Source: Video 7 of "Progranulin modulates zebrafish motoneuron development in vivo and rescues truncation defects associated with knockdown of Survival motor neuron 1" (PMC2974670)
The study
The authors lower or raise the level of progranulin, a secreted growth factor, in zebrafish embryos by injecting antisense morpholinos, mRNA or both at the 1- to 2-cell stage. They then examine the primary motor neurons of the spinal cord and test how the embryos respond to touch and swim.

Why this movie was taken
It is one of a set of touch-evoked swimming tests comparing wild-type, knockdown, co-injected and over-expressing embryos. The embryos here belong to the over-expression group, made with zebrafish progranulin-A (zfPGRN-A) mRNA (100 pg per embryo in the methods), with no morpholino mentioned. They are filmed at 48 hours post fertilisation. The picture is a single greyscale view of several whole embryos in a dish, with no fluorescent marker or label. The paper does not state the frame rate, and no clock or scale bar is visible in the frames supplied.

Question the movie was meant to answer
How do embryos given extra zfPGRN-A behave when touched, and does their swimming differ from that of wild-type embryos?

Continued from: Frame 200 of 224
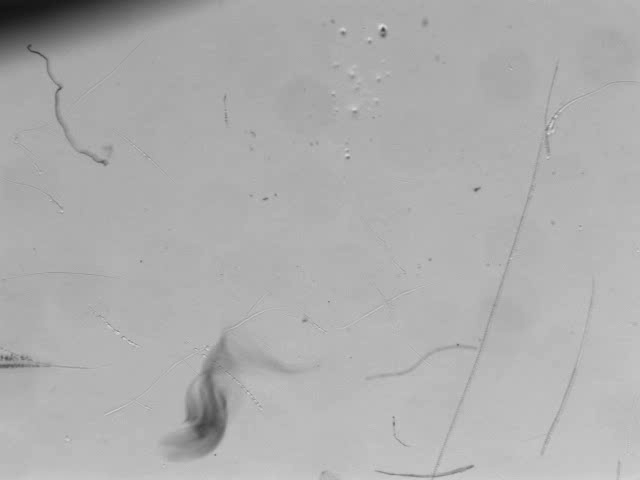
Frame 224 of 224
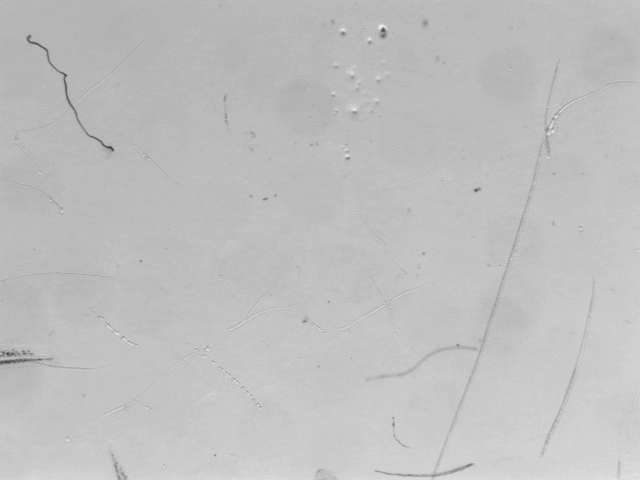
The last-touched embryo ends its escape bout just beyond the edge of view. It first crosses the edge with its trunk and a widely swung tail still showing, then only the tail remains, in two blurred positions as if caught in a stroke. Within about four more frames it is one sharp, pigmented tail that then barely moves. Spinal motor neuron firing has probably stopped, returning the trunk to rest as in normal episodic swimming. The start and likely end fall within about sixteen frames, or eight new pictures, but the unstated frame rate prevents conversion to time, and the hidden trunk leaves distance and final posture uncertain.

The other edge-of-view embryo shifts and tilts slightly as the swimmer passes, without joining in, so the wake probably moved it passively.

These embryos can start, sustain and apparently terminate swimming despite extra zfPGRN-A. Gross motor failure is unlikely; subtle changes would require timed comparison with wild type.

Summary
A touch excites trigeminal endings in the head skin or Rohon-Beard neurons in the trunk and tail. In wild type, these recruit reticulospinal cells for an escape bend, then spinal circuits that alternate motor neuron firing between the two sides. This movie shows only the behaviour, with each picture stored twice and no known frame rate. Five grossly well-formed embryos rest at frame 1. The first bends at frame 28 and has left view by frame 32. After long probe overlap a second bends at frame 72, its tail sweeping over a neighbour. The neighbour blurs in that picture and runs across a third embryo at frame 74, which has left its place by frame 76. Two of these leave by about frame 93. The third animal of the chain, probably the neighbour, stops by frame 80, is later rolled and pushed passively, then escapes at frame 144. A tail at rest by frame 158 is probably its own. The last embryo stays quiet until frame 191, bends at 192, reverses heading, keeps swimming at frame 200 with the probe gone, and is at rest just outside the view by about frame 208. Extra zfPGRN-A therefore left initiation, propulsion and probably termination of swimming working.

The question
The movie answers this partly. Embryos given zfPGRN-A mRNA can escape and swim: all five moved vigorously at least once (frames 28–31, 72–93, 144–149 and 192–207). Two were probably recruited by other embryos' bodies more than by the probe. Fast turns and spread tail positions suggest strong strokes, and straight resting bodies argue against gross paralysis or spontaneous overactivity. No wild-type embryo is in this movie, but the study's companion wild-type movie at 48 hours looks broadly similar: embryos also lie under the probe for ten or more frames, then bend within one new picture and swim, and all four have left the view by the end. In the companion zfPGRN-A knockdown movie, touched embryos move only short distances and all five are still in view at the end. The over-expressing embryos thus resemble wild type far more than knockdown. A subtle gain or loss remains possible, because contact time and force, beat frequency and speed cannot be measured, swimmers leave the view, and excess progranulin protein is not shown.

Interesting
1. Prolonged probe overlap often failed before a sudden escape (frames 14–27, 52–71, 98–143, 180–191). Wild-type embryos in the companion movie show the same delay, so it is probably a feature of the test rather than of zfPGRN-A. Touch neurons may respond better to rapid indentation than to slow pressure, or contact came late. Moderate confidence in the delay, low in the cause. Test force-calibrated taps and slow presses with high-speed side-view imaging, in wild-type and overexpressing embryos.

2. Two embryos swam in turn just after being crossed by another's tail or body (frames 72–76), yet the distant embryo ignored a swimmer crossing its tail, and weak water movement triggered nothing. In the companion wild-type movie, an embryo reached by a swimmer stayed put. Body contact fits best, but wake or the probe could contribute, and these few cases cannot show heightened sensitivity. Low confidence. Test calibrated touches and water jets in both groups, with and without lateral-line hair-cell ablation.

3. Probably the same embryo made a short bout at frames 72–80, ended by running into another, then a sharp turn and departure at frames 144–149. Collision or stimulus strength may set bout length; a wild-type embryo in the companion movie also stopped after about one body length, against another embryo. Low confidence, because identity during blur and the later bout length are uncertain. Test graded stimuli with wide-field tracking and motor nerve recording, comparing zfPGRN-A doses with control mRNA.

